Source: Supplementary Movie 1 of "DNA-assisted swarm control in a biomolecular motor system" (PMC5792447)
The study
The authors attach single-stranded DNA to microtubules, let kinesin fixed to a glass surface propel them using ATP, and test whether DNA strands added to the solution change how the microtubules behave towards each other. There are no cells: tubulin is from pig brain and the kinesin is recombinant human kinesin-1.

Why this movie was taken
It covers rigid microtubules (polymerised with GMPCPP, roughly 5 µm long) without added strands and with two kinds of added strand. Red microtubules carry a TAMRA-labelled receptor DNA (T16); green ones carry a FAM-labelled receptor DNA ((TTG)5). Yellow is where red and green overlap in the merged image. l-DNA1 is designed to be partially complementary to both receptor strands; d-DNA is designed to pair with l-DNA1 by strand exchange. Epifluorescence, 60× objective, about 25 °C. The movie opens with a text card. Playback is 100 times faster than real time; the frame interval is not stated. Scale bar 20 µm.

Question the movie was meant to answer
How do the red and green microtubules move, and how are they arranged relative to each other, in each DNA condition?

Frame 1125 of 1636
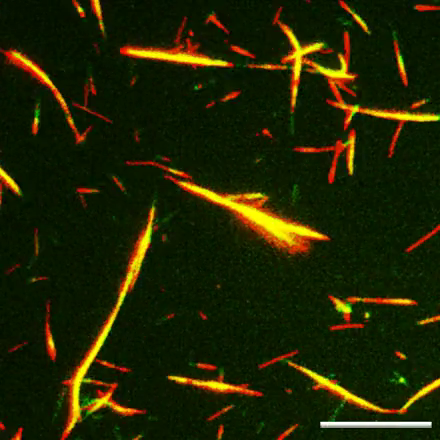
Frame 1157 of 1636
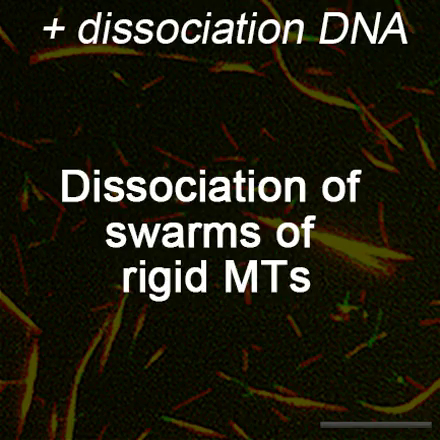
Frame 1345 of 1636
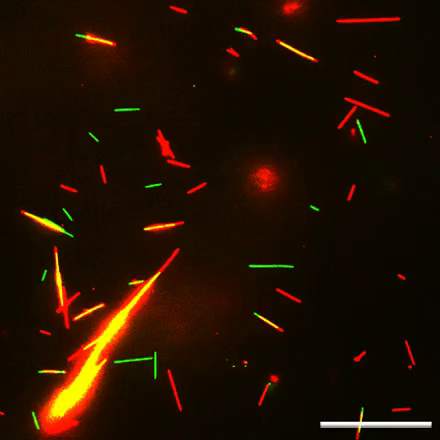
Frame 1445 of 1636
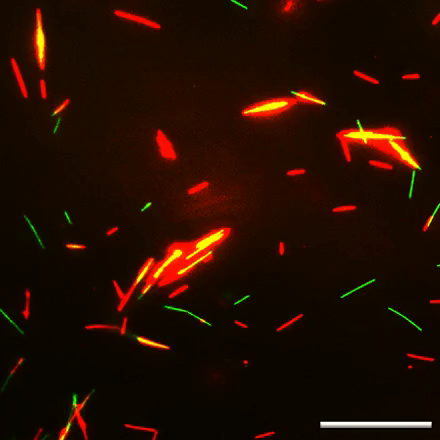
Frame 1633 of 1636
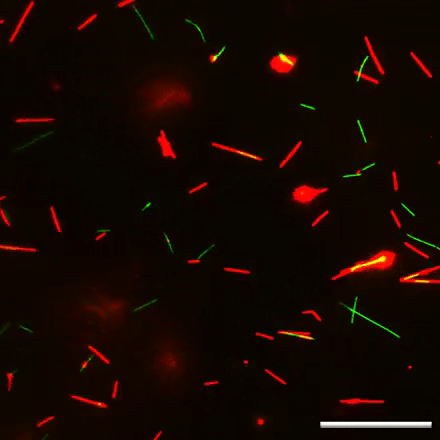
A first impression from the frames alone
A compact mixed bundle survives d-DNA and a collision with an immobile aggregate while larger swarms disintegrate. A similar spindle-shaped mixed swarm appears at successive positions along one nearly straight line in frames 1399, 1445, 1493 and 1539. By the scale bar it advances roughly 20 µm per sampled interval. At 1493 it overlies the immobile TAMRA aggregate, and by 1539 it lies beyond it, apparently unchanged and without obvious delay. Over the same interval the much larger swarm frays. Stability therefore does not simply rise with size. Inference: in a small, polarity-sorted bundle all members are pushed the same way, so little shear acts on the remaining bridges and no force separates filaments even when bridges are lost. Tight packing that excludes d-DNA is an alternative. The aggregate also keeps much the same outline, so contact with immobile material did not capture the bundle.

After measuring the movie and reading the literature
A small mixed microtubule bundle outlasts a large one
After the unlinking DNA strand was added, one thin bundle of red and green microtubules glided across the field for about three minutes at normal speed, passed over a stuck red clump and left the view still bundled, while the one large swarm in the field split into two parts moving in opposite directions and then frayed.

The first reader proposed that a slim mixed bundle survives d-DNA because its members all point one way. The test this needs, survival against polarity, size and linker content, cannot be run here: there is one large swarm, both channels saturate, the linker is unlabelled and bundles leave the field. The partial checks available came out mixed.

The bundle itself is real: one object, followed through 18 consecutive distinct images from right edge to left, core about 8 um long, about 3 min if images are 10 s apart, as Fig. 1h implies. It moved about 4.1 um per image, like single microtubules (3.9-4.0). It did not slow at the stationary red aggregate or leave material there, though its heading changed by about 19 degrees. Two of two objects seen crossing the aggregate, the other a single microtubule, passed and left it in place. Its green signal fell 16%, against 12-13% for two stationary microtubules, so loss of a filament is neither shown nor excluded.

The single large swarm held two opposed parts: its upper tip retreated southwest until 1381, then a sub-swarm slid out northeast. That fits the reader, and a sister paper already reports that only same-direction microtubules swarm. Against the reader, the northeast sub-swarm, moving one way, opened into near-parallel rods by 1462, some still two-coloured. Among five small two-colour objects tracked, three kept their core, one shortened from 9.3 to 7.0 um, and one pair lost about half its overlap. None was seen to separate fully, so survival times are only lower limits. One-way motion is not sufficient for stability.

Across the clip, two-colour area fell from 3085 to 233 px. The paper plots dissociation over tens of minutes with about 20% still associated (Fig. 1i), and residual association also appears in Fig. 3f and Fig. 5d. A few intact bundles within three minutes are therefore expected. One point against this reading: the large swarm broke within 120 s, so elapsed time alone does not explain the contrast. The no-linker section shows only small, brief overlaps.

Judgement (inference): incomplete, unsynchronised dissociation in a short window, about 70%; polarity as main cause, 15-20%. Seen: one bundle persisting and one bipolar swarm splitting. Untested: the cause. Nothing here supports a general rule about size or polarity.

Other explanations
1. Polarity sorting decides survival (first reader), about 15-20% as main cause. Seen, for: the 1 large swarm held two parts gliding in opposite directions; the sister paper reports that same-direction MTs swarm and opposite ones pass. Seen, against: the NE sub-swarm travelled one way at 1402-1441 yet opened into near-parallel rods by 1462; one of these, itself two-coloured, went on NE through 1501. E, a small pair gliding one way, lost about half its overlap, and B shortened. One-way motion is therefore not sufficient. Limit: the sub-swarm carries thick out-of-focus red material and polarity of each member is not seen.
2. Tight packing excludes d-DNA, about 5%: untested; a thin bundle should be reached sooner than a thick one.
3. Methylcellulose depletion (0.2%) holds it without linkers, about 5%. Against: the no-linker section has 0-3 small overlaps per image, none in the last 12 images. It tests formation, not persistence, and its buffer is assumed the same.
4. Different bundles in successive frames: excluded.
5. Bleed-through or saturation faking a mixed bundle: unlikely; many red MTs show no green and the green core is narrower than the red body.

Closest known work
Nearest: PMC6079095 (opened, passages). Same motors, DNA and d-DNA; swarms are unidirectional, MTs meeting head-on pass without swarming, and residual association depends on d-DNA dose. Left as new: only a single-object description of one compact bundle after d-DNA, and one large swarm whose two opposed parts separate.
PMC5792447 (source, opened): bulk partial dissociation in Fig. 1i and the same large swarm in Fig. 1h; single bundles not followed.
PMC11141615 (opened): DNA-controlled disassembly, colocalisation 50% to 21% over tens of minutes, 'most' MTs dissociate; ensemble only.
PMC7476543 (review): search result only, not opened.

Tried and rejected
Different bundles: rejected by tracking. Slowing, capture or deposition at the aggregate: no sign. Special ability to cross it: a single MT also crosses. Filament counting: impossible, saturated. Size-survival curve: not possible with 1 large swarm and censored small objects. Stationary green sums at 1441-1492 discarded for overlap; the second stationary MT is also disturbed at 1420-1432, so 1411 is the reference. Control frame 310 discarded (title card). Track D seed failed and was followed as D2; track C's 1441 value is a merge with the main bundle. My first version set E aside and called B intact; both are now counted as evidence against. Green edge positions in the kymograph are contaminated by other objects and not used. Movie 4 counts are display-saturated, used only to say mixed objects remain.

